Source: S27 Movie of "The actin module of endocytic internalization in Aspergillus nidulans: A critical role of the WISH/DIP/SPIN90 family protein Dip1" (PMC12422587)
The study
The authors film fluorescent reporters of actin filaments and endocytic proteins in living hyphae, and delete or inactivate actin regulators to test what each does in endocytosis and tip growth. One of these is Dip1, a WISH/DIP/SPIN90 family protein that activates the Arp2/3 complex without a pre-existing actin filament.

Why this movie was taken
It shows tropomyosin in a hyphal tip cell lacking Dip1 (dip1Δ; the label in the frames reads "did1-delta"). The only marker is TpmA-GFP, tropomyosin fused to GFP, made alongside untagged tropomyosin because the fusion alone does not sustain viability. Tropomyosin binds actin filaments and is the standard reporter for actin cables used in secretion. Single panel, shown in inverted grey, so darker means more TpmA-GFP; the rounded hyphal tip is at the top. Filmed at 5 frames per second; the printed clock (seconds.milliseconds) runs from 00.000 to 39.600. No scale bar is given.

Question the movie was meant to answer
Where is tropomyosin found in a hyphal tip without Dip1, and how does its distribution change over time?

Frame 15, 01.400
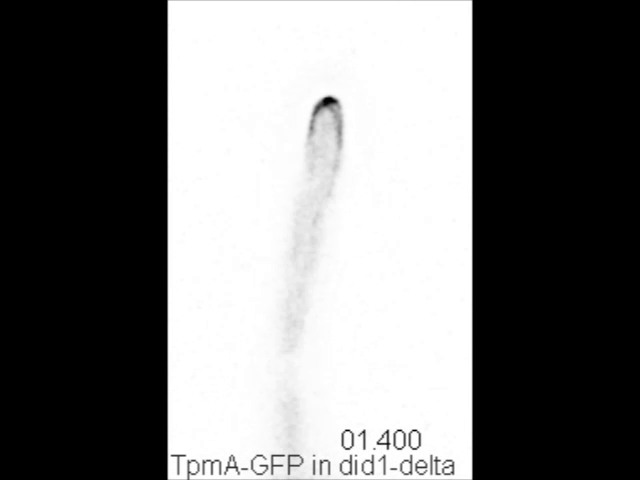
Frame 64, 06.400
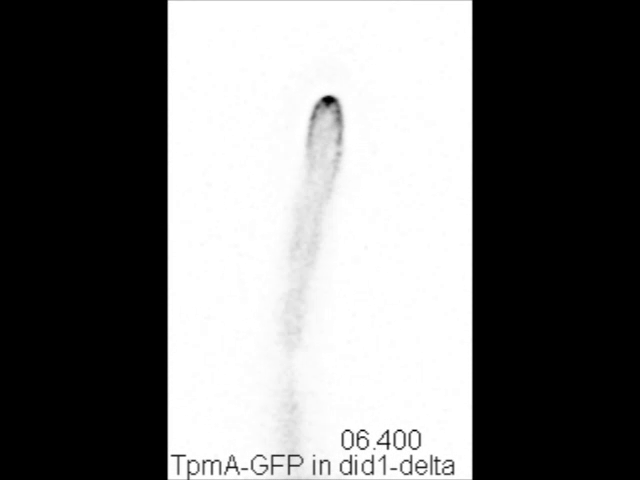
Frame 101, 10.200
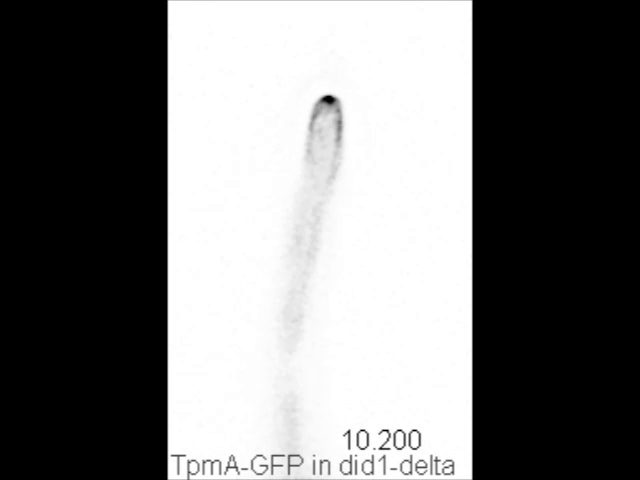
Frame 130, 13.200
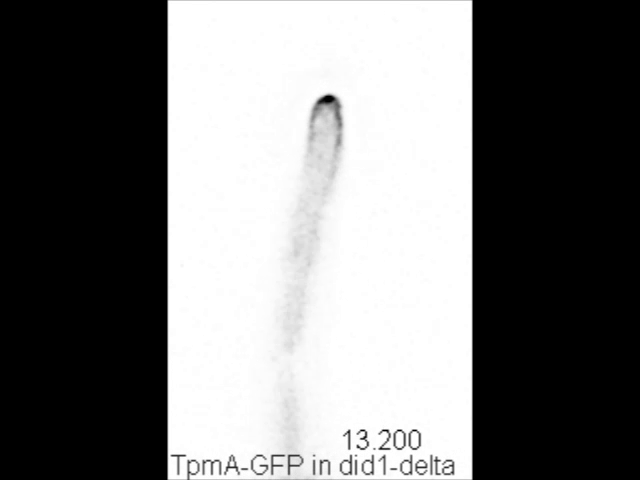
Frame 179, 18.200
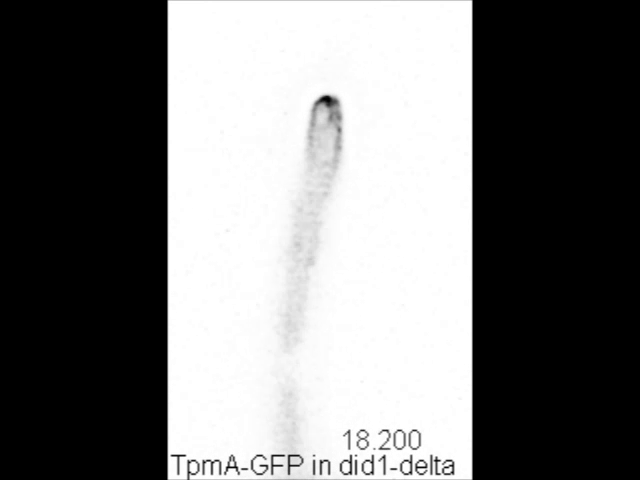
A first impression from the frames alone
Cortical tropomyosin streams away from the apex while the enriched zone stays in place. Seen (frame-by-frame tracking in the notes): dense and weak stretches on both flanks move rearward at roughly 0.05 to 0.1 hyphal widths per second, while the apical focus and general layout persist. Known: endocytic patches normally form at fixed cortical sites, whereas formin-made cables lengthen from the apex; wild-type A. nidulans tropomyosin marks cables and the Spitzenkörper (PMC4860496). Inference: the flank signal without Dip1 is mostly retrograde flow of beaded cables. It is a clear way to tell patches from cables in a mutant where a dotted, collar-like pattern could be mistaken for patches. Contour sheets alone do not show the motion well, so it rests on the notes' tracking.

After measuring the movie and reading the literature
Tropomyosin cables stream backward from a fungal tip
In the one filmed mould tip lacking Dip1, tropomyosin signal along both sides moves on average backward from the growing tip while the bright zone stays put, matching a flow of actin cables that the source paper already describes.

A hypha builds actin cables at its apex and dismantles them farther back. The question was whether the tropomyosin on the flanks of this Dip1-less tip sits in fixed patches or moving cables.

Two decisive tests are missing: no movie inactivates formin under TpmA-GFP, and none adds a patch marker. Nor did two Lifeact dip1Δ movies at 1 fps clearly repeat the flow in my measurement (S25 weak, S26 none).

Within this one cell the average motion is rearward on both flanks. After removing duplicated frames (205 distinct of 387), the velocity spectrum peaks at +3 px/s on the left and +2 on the right, with a rearward bias above all 60 shuffled controls per flank. Of 20 windows of 8 s, 18 lean rearward. With a hypha 30-39 px wide this is about 0.06-0.09 widths per second, the first reader's figure. Injected spots were recovered with the right sign, and the tip drifts the other way at about 0.1 px/s. Wild-type Lifeact patches come out near-stationary. The bright zone shifts only 5-7 px while its contents would travel 80-120 px.

Several measurements cut the other way. Single streaks picked automatically were mixed, 21 rearward against 16 forward. A slow or stationary part remains on the right. A weaker rearward bias also appears on the centreline and behind the bright zone (14 of 20 windows), so some cytoplasmic streaming is not excluded. The apical focus persists but dims.

Cables remain the best reading. The source shows patches excluded from the apical zone of dip1Δ tips, Lifeact lines tilting away from the apex, and no cables in sepA1 formin mutants at 37 °C, with or without Dip1. For this tropomyosin flow, the motion is seen; formin drive and distal disassembly are inferred.

It is not new. The paper describes 'a remarkable flow of actin cables extending from the SPK towards basal regions' in dip1Δ and says they are also detectable with TpmA-GFP, citing this movie and its montage, Fig 15J. PMC4860496 measured wild-type tropomyosin cables lengthening at 0.58 µm/s and photoconverted tropomyosin moving linearly from the tip. I found no tropomyosin kymograph or speed in dip1Δ. Any slowing, perhaps to 0.1-0.2 µm/s if the hypha is 2-2.5 µm wide, is untested without a scale bar and matched control.

The paper's statement that these cables 'do not travel away from the tip' fits if cables stay anchored there and grow while their far ends are dismantled, as the Discussion suggests.

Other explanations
1. Rearward cytoplasmic streaming carrying tropomyosin or fragments. For: weaker rearward bias on the centreline and farther back. Against: bias is stronger on the flanks (0.415, 0.342 against 0.167), although cables above and below the focal plane could also cross the centreline. Probability 0.06. 
2. Tropomyosin on endocytic patches. For: dotted look; a slow component on the right. Against: wild-type Lifeact patches are near-stationary with the same measurement, though that control lacks the mutation; dip1Δ patches sit behind the cable zone. Probability 0.03. 
3. Actin worms. For: they also move rearward at about 0.35-0.4 µm/s. Against: the source reports no tropomyosin in worms. Probability 0.02. 
4. Stage drift, growth or focus change. For: the focus dims. Against: the tip moves the other way at about 0.1 px/s. Probability 0.01.

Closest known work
PMC12422587 (source, opened): same movie, same conclusion; the flow is plotted with Lifeact. Left over: a TpmA kymograph and speed in dip1Δ. 
PMC4860496 (opened): wild-type A. nidulans GFP-TpmA cables elongate at 0.58 ± 0.03 µm/s (0.28 when overexpressed) and reach 2.9 ± 1.2 µm; photoconverted mEos-TpmA moves linearly away from the tip in a kymograph. Same protein and motion; Dip1 present and a different tag and promoter. 
PMC4480850 (search abstract only): yeast cables in constant turnover growing from the bud neck; other organism.

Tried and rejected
First synthetic control failed because static background swamped the spots; repeated with time-shuffled noise, it worked. Automatic single-streak picking gave mixed signs, so no per-streak speed is claimed. S25 and S26 at 1 fps gave weak or no flow; the S26 flank lines were straight and hand-set, so its zero is weak evidence. S28 too small. No speed taken from Fig 15H, whose scale I could read only roughly. An earlier draft of this report cited a yeast paper id that no search had returned; it is removed.

